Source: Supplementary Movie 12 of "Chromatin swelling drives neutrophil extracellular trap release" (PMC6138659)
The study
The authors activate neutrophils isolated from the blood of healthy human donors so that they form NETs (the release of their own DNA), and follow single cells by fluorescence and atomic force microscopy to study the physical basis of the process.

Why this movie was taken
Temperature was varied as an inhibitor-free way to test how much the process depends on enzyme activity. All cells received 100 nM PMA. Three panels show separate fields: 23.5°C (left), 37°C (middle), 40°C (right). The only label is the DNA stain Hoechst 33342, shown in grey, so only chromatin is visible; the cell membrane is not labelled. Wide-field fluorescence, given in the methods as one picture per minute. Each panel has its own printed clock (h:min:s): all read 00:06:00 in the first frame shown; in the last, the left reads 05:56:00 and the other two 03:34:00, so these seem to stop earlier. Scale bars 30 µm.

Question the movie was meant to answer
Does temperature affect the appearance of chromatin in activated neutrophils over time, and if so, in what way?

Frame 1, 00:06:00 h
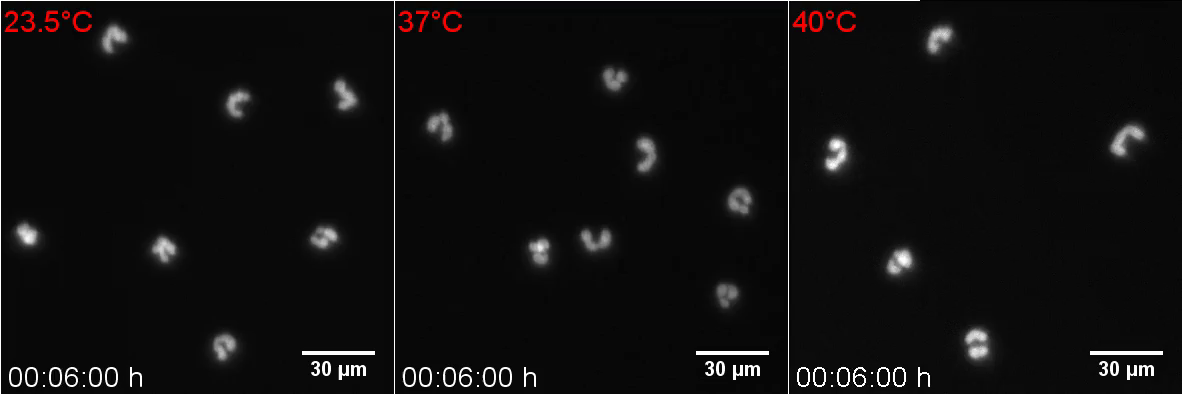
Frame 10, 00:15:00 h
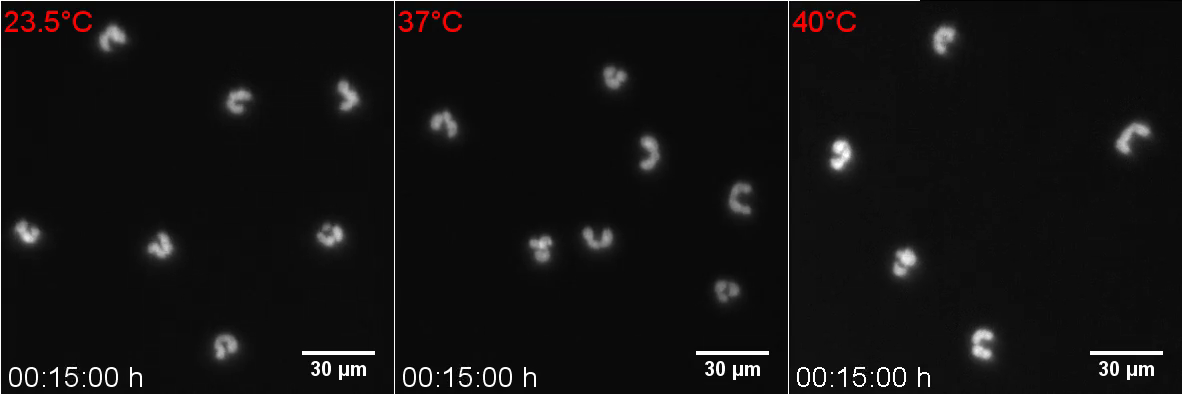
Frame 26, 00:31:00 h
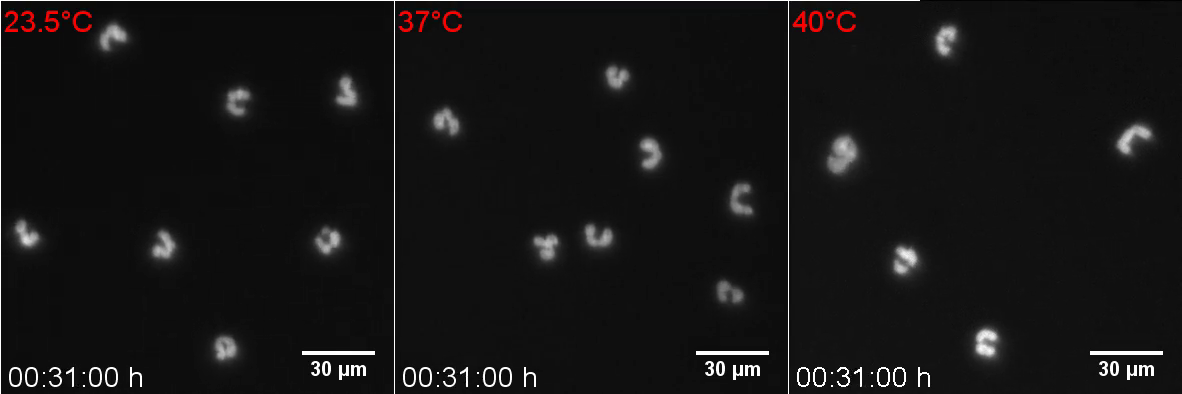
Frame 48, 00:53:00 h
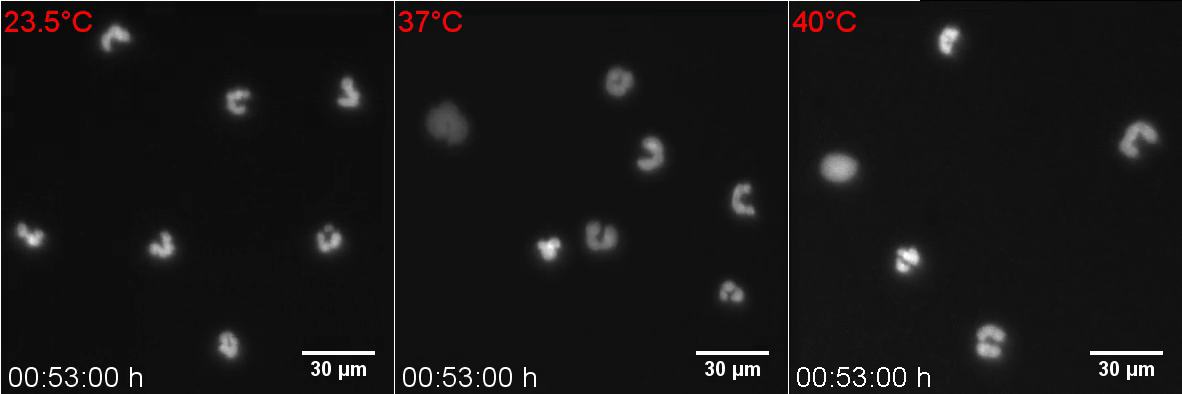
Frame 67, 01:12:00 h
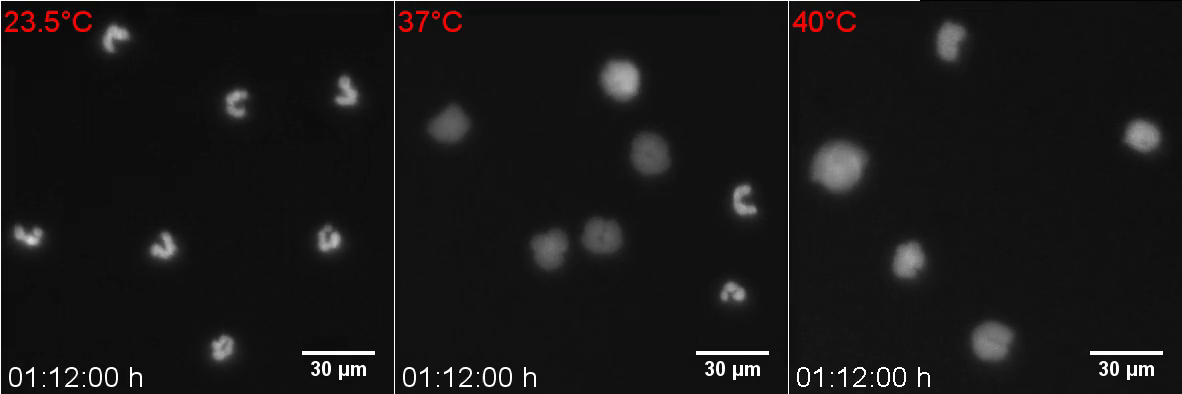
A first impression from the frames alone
A lobed nucleus draws together and brightens just before it loosens. Seen: the clover nucleus is of ordinary brightness at frame 31, becomes smaller and clearly brighter at frames 41-51 while its neighbours dim or stay the same, and is wide and faint by frame 61. The notes describe brightening after lobe loss, but here it comes while lobes are still compact. Known: neutrophil nuclei are deformable and lobes stack when the cell rounds. Inference: either the cell retracts and stacks its lobes before chromatin fails, or chromatin briefly condenses further. Either would be a visible warning stage within the apparently silent lead-in.

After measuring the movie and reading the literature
Some neutrophil nuclei draw in before swelling
In about one in six PMA-treated human neutrophils seen by ordinary fluorescence (9 of 52), the lobed nucleus clearly shrinks in outline and brightens for a few minutes before its DNA swells; lobes drawing together and rounding up is the likeliest reading, but the cause was not tested and true DNA packing is not excluded.

No nuclear volume, membrane signal or contractility test exists for these wide-field cells, so what causes this event is untested. The event itself is real. The clover nucleus draws its lower lobe into the upper pair between frames 31 and 47 and swells from about frame 53. Half-maximum area falls 18%, brightness rises 26%, total Hoechst only 10%, with no saturation or change of sharpness. It began the movie nearly as compact, spread, and then drew in again, so frame 31 flatters the effect. The neighbour that dims is simply swelling earlier.

It is a minority behaviour in wide-field. The strict test is met by 3 of 16 main-movie cells, one at each temperature, and by 9 of 52 cells in Movie 3; there, 8 of 34 meet it before onset against 1 of 34 twenty minutes earlier. Movie 3 seems to include the clover, so this is one experiment. Averages do not support a general stage: in fixed windows brightness, area and Rg do not differ from twenty minutes earlier, nor from other cells at the same clock time, and the best-moment area dip is not significant. None of four PMA cells in Movie 7 shows it.

The confocal movie differs. In 6 of 6 nuclei area and Rg fall; five then swell and one rounds into a small nucleus without swelling in the frames examined. In-section brightness rises against bleaching and texture is lost in 6 of 6. Mean times area is roughly conserved in four, but signal leaves the plane in two. Rounder lobes, rim chromatin mixing inward, or modest compaction all fit.

I favour lobes converging and rounding (about 60%) over true compaction (about 22%) and focus or rotation (about 10%). Cell retraction as the driver is inference, and the small outline change, 1% in one cell whose nucleus lost 28%, speaks against the simplest version. Narrowing before nuclear swelling (PMC10418979) and ROCK activity peaking near 60 min (PMC8899566) make it plausible, no more.

The source paper's text says chromatin area "stayed constant" in this phase, yet its Fig. 1b falls from about 60 to 48 µm² to a minimum at t1, and Supplementary Fig. 3a dips in cell 3 but is flat in cells 1-2. The area part is therefore already in print, plotted but not discussed. What remains is the accompanying brightening and texture loss, and its frequency. PMC7132277 could not be opened, and Fig. 2 and Supplementary Figs 4, 5 and 8 were not viewed. Fast z-stacks aligned to onset would decide.

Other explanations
1. Brief true compaction of chromatin (volume falls): about 22%. For: core brightness in the optical section rises (TL 149-163, C 143-167, R 126-159, L 139-157, B 144-162, BR 138-157); mean times area stays roughly constant while area falls in 4 of 6 (C until 62 min, R, L, B; arithmetic on). Against: it falls in TL and BR and late in C, so signal leaves the plane there; rim chromatin mixing inward raises core brightness without compaction; rounder lobes fill more of the section; no volume; wide-field median weak.
2. Focus or rotation alone: about 10%. For: single plane; TL lobes blur and one lobe of C leaves the plane just before swelling. Against, for the clover: sharpness flat, integrated signal not lost, neighbours unaffected.
3. Staining drift, lamp or scaling alone: about 3%. For: shared slow rise. Against: shape change; the 23.5°C cell has integrated ratio 1.00.
4. Chance shape fluctuation before onset: about 5% for the strong cases. For: area dips of 5% or more are seen 20 min earlier too (13 of 33, against 19 of 33 before onset). Against: dips over 10% are 9 of 33 against 2 of 33.

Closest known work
Nearest: PMC6138659, the source (opened). Same: the area fall before t1 is plotted in Fig. 1b and Supplementary Fig. 3a cell 3. Left as new: only that it comes with brightening and texture loss, and how often the strong form occurs (9 of 52).
PMC10418979 (opened): fixed cells narrow by 25-30% and gain height by 30 min, nuclei still segmented. Differs: no nuclear shrinkage timed to onset in passages read.
PMC8899566 (opened): ROCK activity and actin polymerisation peak near 60 min; suggests actomyosin may deform nuclei. Offers a possible force only.
PMC10486724 (opened) and PMC9813678 (opened): nothing on pre-swelling contraction in passages read.
PMC7132277: could not be opened, likely relevant, unchecked.
Recall only: loss of lobules and of the eu/heterochromatin distinction in NETosis is long known, which would cover the texture loss.

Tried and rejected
Results against the reading. Movie 3 fixed windows, matched n=34: no difference from 20 min earlier in peak (1.066 v 1.072, p=0.86), area (0.983 v 0.993, p=0.60) or Rg (1.001 v 0.986, p=0.11). Same-clock control, n=45: peak 0.000 (p=0.46), area -0.017 (p=0.12), Rg +0.006 (p=0.49), integrated -0.009 (p=0.0015). Best-moment dip, n=33: area 0.937 v 0.965 (p=0.088), brightness share 1.036 v 1.018 (p=0.03, uncorrected for three tests), Rg 0.983 v 0.974 (p=0.70). One of 5 cells at 23.5°C also met the strict test 20 min earlier. No significance test was run on the 8 v 1 or 9 v 2 counts, whose cut-offs were chosen by me. Movie 7 PMA: 0 of 4.
Methods dropped: fixed-threshold area (flat for the clover); onset by fall in peak brightness (circular); cell outline in a check (clipped, redone); skeleton lobe width and lobe-count radius (too noisy to show single lobes shrinking); PLL-g-PEG as a low-adhesion test (tracks lost). An earlier draft said all six confocal nuclei swell; BR does not within the frames examined.

